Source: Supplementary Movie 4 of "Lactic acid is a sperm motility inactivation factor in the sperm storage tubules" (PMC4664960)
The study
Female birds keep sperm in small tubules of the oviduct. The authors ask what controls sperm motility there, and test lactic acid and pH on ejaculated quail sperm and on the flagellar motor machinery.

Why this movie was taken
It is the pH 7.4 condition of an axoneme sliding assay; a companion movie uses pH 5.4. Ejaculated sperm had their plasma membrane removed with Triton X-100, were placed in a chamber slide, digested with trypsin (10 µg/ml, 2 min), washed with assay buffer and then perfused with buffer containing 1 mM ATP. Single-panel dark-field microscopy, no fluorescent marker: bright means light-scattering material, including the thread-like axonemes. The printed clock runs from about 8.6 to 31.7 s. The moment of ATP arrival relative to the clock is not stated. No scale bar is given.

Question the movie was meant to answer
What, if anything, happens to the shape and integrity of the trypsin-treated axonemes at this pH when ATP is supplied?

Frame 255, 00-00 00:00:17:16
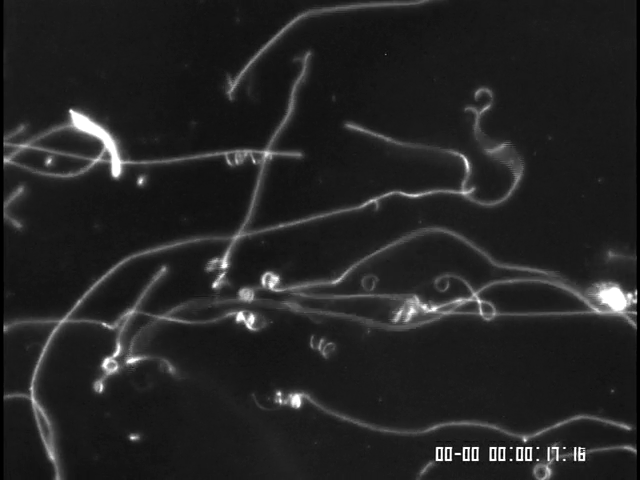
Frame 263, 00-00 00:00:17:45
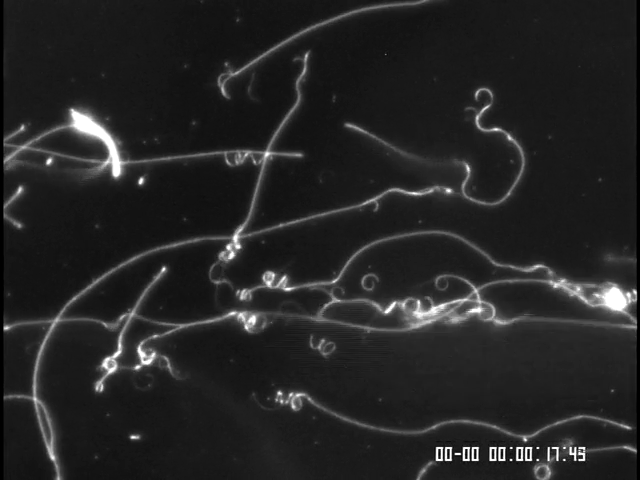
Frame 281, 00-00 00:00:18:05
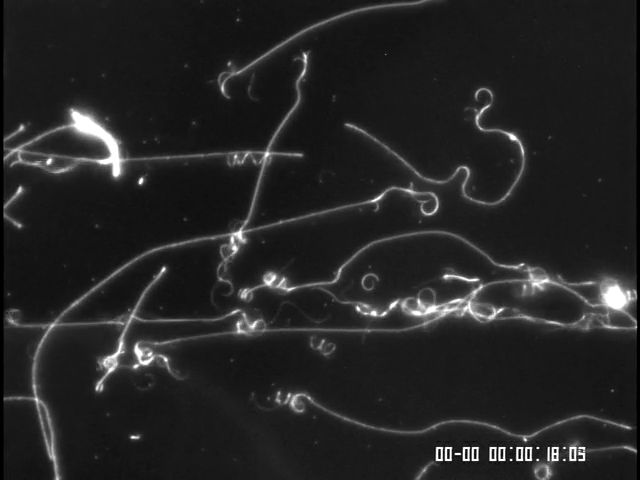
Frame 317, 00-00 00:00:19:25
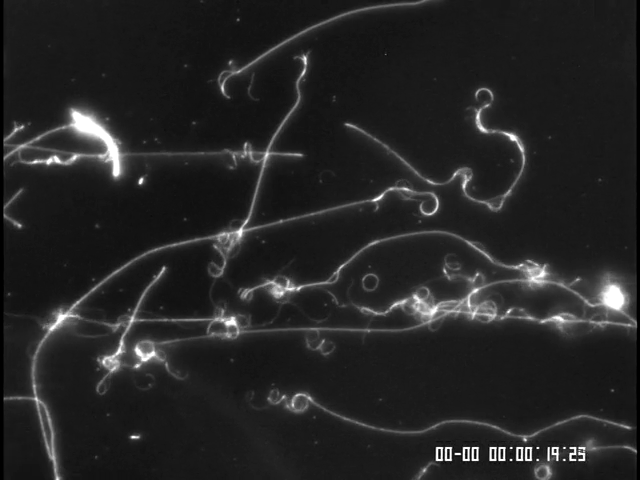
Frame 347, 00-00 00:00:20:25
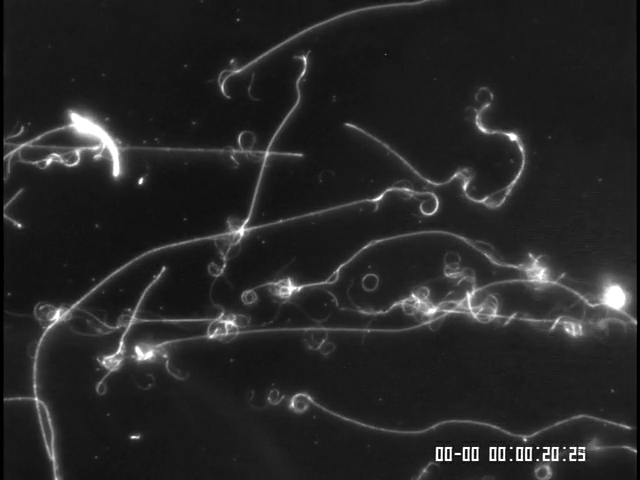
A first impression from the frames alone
Disassembly stalls and loops pile up where axonemes cross. Seen: coils move up the steep shaft, stop at its crossing with the long curved shaft and stay there for over ten seconds while the shaft above remains single. The lower horizontal axoneme also gathers tangles at its crossings with the long curved shaft and the short axoneme. Inference: a crossing neighbour may clamp the doublets, block the moving coil, or add glass contact, so an external contact could act like a link that limits sliding. The background does not predict this.

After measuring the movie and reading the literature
Unravelling sperm tails halt at some crossings
When stripped quail sperm tails are fed ATP their filaments slide apart and coil, and in this one movie new clumps ended up at 3 of 6 places where tails cross, but 6 of the 9 new clumps lay elsewhere, so it is not shown that a crossing is what stops the unravelling.

Trypsin-treated, demembranated sperm tails come apart when ATP drives their doublet microtubules past one another. The first reader saw coils stop and pile up where axonemes cross, and suggested a crossing neighbour acts as a clamp.

First, what does not support a general rule. In this single field, 3 of 9 new knots lie within 15 px of a crossing, against 12% expected by chance (p = 0.089; p = 0.28 at 25 px), and one of the three existed before ATP. Three of five crossings compared before and after gained no material. Coils on isolated shafts also stay where they are, the refuting condition the reader named, though those barely travelled and so test it weakly. The decisive test, an obstacle laid across an isolated axoneme, or many sparse and dense fields, cannot be run on these data.

The named events are there. One coil climbs the steep shaft, slows near frame 265 and settles at the crossing with the long shaft, still for about 11 s to the end. The shaft above remains single and still. Sliding elsewhere was more active after this coil slowed, so a general end of sliding is not the reason. On the lower horizontal axoneme, coils collect at the long-shaft crossing and loops appear around the short axoneme. Between these crossings brightness falls to 0.34-0.57 of its earlier value while just beyond the short axoneme it keeps 0.73-0.96, for about 6.5 s. Then the far side splits too. An earlier, wide measuring box did not show this step; it included another shaft and was replaced.

What this means is open. The step lies somewhere between x 106 and 145, which includes a kink present before ATP as well as the crossing. The steep shaft showed no fixed point at its crossing beforehand, but came to rest as the coil approached, so settling on the glass is a fair rival. Snagging and clamping are inferences, at about 0.4 together; a true clamp is at 0.2.

Movie 5 (pH 5.4) slides little and gives no clear repeat, 0 of 1. The paper plots only the percentage of sliding axonemes in Fig. 4i and does not discuss crossings in the passages read. The nearest paper opened reports extruded bull sperm fibres ending in loops at the midpiece. What is left as new is only a possible role for a crossing neighbour: real events, too few to show cause.

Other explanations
1. Glass attachment, a pre-existing kink or uneven digestion sets where splitting stops (about 0.4). For: isolated coils at (300,403) and (283,287) hardly advance; the steep shaft above the crossing comes to rest from about frame 257, as the coil nears; the lower axoneme has its kink from frame 1. Against: the steep shaft was broad, 10-13 px, from row 175 to 260 in frames 241-253 with no narrow point at the crossing, so no firm anchor was evident; that broadening could be wiggle or defocus.
2. Chance overlap (about 0.15). For: the knot tests are not significant. Against: the steep coil was tracked to the spot.
3. General end of sliding (about 0.05). For: activity falls everywhere by about frame 360. Against: the steep coil slowed near frame 265, before the left crossing's peak; a new split opened at frame 503.
4. Perfusion flow carries loose coils until they catch. For: flow displaces shafts in frames 205-257. Against: it does not readily explain one-sided thinning. Not separable from snagging and counted with it.

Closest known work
Nearest opened: PMC4749303 (passages): on ATP, bull sperm doublets are extruded, and over 90% of extruded fibres stop sliding and form loops at the midpiece. Same: sliding ends in stable loops. Different: no crossing flagellum is named in the passages read. Left as new: a possible role of a crossing neighbour in where splitting ends. PMC4790857 (passages): dynein pushes microtubules against stationary pinning points in cells. Same: motor force against a held point. Different: single microtubules in cells, not axonemes. PMC10310797 (passages): protease-treated sea urchin axonemes split partly or fully with ATP. Same: assay. Different: crossings not mentioned in the passages read. PMC12056559 (search opening only, not opened): simulated pinned filaments. Nine searches in all found no report of crossings halting disintegration; open papers' titles and abstracts only.

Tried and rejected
Threshold coil front: locked onto the crossing's own brightness. All-blob test: favours bright crossings, replaced by gain-only knots. First narrow box for the lower axoneme lay at the edge of the long shaft; a wide box included that shaft and showed no clean one-sided thinning (about 30% fall on one side, 10-20% on the other; peak brightness did not fall), so I repeated it with a clear box. The first draft's statement that the steep shaft's dimming was no larger than on a reference shaft was too strong and is corrected. Upper horizontal axoneme: stub beyond the crossing 396 to 364, other side 316 to 193 by frame 317, but a coil present before ATP sits beside it and the stub was brighter from the start; not counted. Overall exposure dips near frames 353-415, so values are taken relative to a reference shaft.

